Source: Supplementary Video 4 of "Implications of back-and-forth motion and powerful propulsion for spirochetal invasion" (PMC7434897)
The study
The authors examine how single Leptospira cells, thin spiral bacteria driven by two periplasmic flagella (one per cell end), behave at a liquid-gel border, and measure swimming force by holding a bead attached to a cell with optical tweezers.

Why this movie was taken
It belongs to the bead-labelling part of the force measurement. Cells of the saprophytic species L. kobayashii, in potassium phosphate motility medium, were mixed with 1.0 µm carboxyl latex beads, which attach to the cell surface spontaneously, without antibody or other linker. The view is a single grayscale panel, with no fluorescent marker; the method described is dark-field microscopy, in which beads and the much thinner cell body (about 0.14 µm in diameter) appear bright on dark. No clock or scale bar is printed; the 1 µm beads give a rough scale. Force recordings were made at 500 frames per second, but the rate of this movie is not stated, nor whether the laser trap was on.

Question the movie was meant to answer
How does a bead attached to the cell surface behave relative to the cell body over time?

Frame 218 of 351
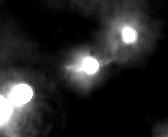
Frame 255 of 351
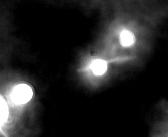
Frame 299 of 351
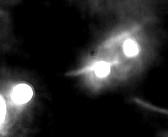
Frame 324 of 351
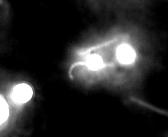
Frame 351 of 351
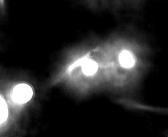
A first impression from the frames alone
Cell body slips past an almost stationary bead over about 20 frames. Seen: between the sheet frames 281 and 299 both tips shift toward the hooked side by a similar amount, well over half a bead diameter, while the bead barely moves. Averaged over each slide, this looks faster than the earlier slide toward the hook (frames 31-91). Inference: the anchor slips along the outer membrane with little force passed to the bead, or something else (weak trap, surface contact) holds the bead. If a bead can slip like this, a bead held in a trap could under-report swimming force. Caveat: the far tip shows a bright end-on spot at 291 and its arm looks longer again by 341, so foreshortening may contribute.

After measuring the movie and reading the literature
Leptospira cell slides past its attached bead
In one episode of about 20 frames, one spiral bacterium slid along a bead stuck to its surface by about one apparent bead width while the bead stayed nearly in place, an example of the bead movement that the authors themselves made this movie to show.

What could not be tested comes first. The movie has no depth information, no stated frame rate and no stated trap state, so cause and force remain inference. The finding rests on one cell and one episode.

The cell carries a bead near its middle, with a body arm on each side. Between about frames 281 and 299 the body shifts toward its left end while the bead stays roughly in place. I read the tips by eye, then again on shuffled, unlabelled panels before opening the key. Both readings agree: the left arm grows from about 20 to 38 px, the right shrinks from about 33 to 18, the sum stays at 52-60 px and the two are strongly anticorrelated. In the camera frame the tips move 16-19 px left, while the bead starts and ends at the same x. That is about one apparent bead width.

Foreshortening alone would not lengthen one arm as the other shortens. A trap is unlikely, because the bead drifts across the field with no fixed return point. The first reader's 'faster' is true only of averages.

Some measurements go against a simple story. After frame 304 the arms move back, but their sum falls to 45 px, so curling or tilt contributes there; the bead also moves opposite to the right arm's growth, which leaves active bead transport open. Two automatic tracers failed.

The best account is ordinary: the cell swims, drag holds the bead back, and the attachment slides on the outer membrane. The paper says so. It describes bead movement by antigen mobility and drag for antibody-coated beads, reports movement with unlinked beads (Video 4), and measures force on cells with a posterior bead. The supplement titles the movie accordingly, and a review credits earlier antibody-linked observations to Charon et al.. Only the size and rate of this one slide are unreported.

The suggestion that slip lowers trapped-bead forces is not supported. In Video 5 the arms trade length over frames 403-439, but the lengthening during the large pull leaves the lower arm almost unchanged, and the overall correlation is weak. In Video 7 the bead stays at the cell end. The 24 force traces in Fig. S1 and Fig. 4 carry no arm lengths. Arm lengths alongside each force trace would settle it.

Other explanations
(1) Foreshortening or curling only, about 9%. For: end-on spot at 291; summed length falls 11 px in the return phase; decisive 3D test not possible. Against in 281-299: a rigid tilt shortens both arms, but one grows 18 px as the other loses 15, repeated blind. (2) Laser trap holding the bead, about 4%. Against: it drifts over 30 px in x with no return point, unlike the trapped bead of Video 5; y jitter 2.7 px per frame against 0.4 for the immobile bead. Jitter alone is weak, since the trapped bead also jitters about 1 px in its own movie. (3) Contact with glass or the neighbouring cell, about 8%. For: another filament comes close from about 286. Against: slip starts at about 281 and the bead keeps jittering. (4) Active transport of the bead without net swimming, about 9%. For: over 304-338 the bead moves about 8 px left as the right arm lengthens. Against in 281-299: a force-free pair should move apart, yet the bead has no net x displacement (inference from drag).

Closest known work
Nearest opened: PMC7434897 (the source), same movie and same statement that beads move on the cell body; left over is only the measurement of one episode. PMC8837006 (opened, review): summarises Charon et al. 1981, antibody-linked beads moving along L. interrogans, and Tahara et al., crawling by mobile adhesive outer-membrane components; same phenomenon, different linker and species. Tahara 2018 was tried under a recalled id and is not in the open collection; Charon 1981 was not found by search. PMC7419657: search abstract only, crawling on kidney cells.

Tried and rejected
Automatic arm tracing failed on overlay. Ridge kymograph is confounded by halo and second bead. Lower-left bead lost by the tracker later, so its jitter is from earlier frames. My earlier claim that Video 5 shows about 14 px slip between frames 301 and 411 is narrowed. Blind reading of 24 panels: from 161-300 to 320-355 the upper arm grows 44 to 59 px but the lower barely changes (30 to 28; sum 74 to 86), which fits uncurling, not slip. Only over 403-439 do they trade (upper 66 to about 53, lower hidden in 2 panels, then 17 to 24). Overall correlation -0.43 in 22 panels. The earlier claim that the cell 'slides back' after 304 is likewise narrowed.

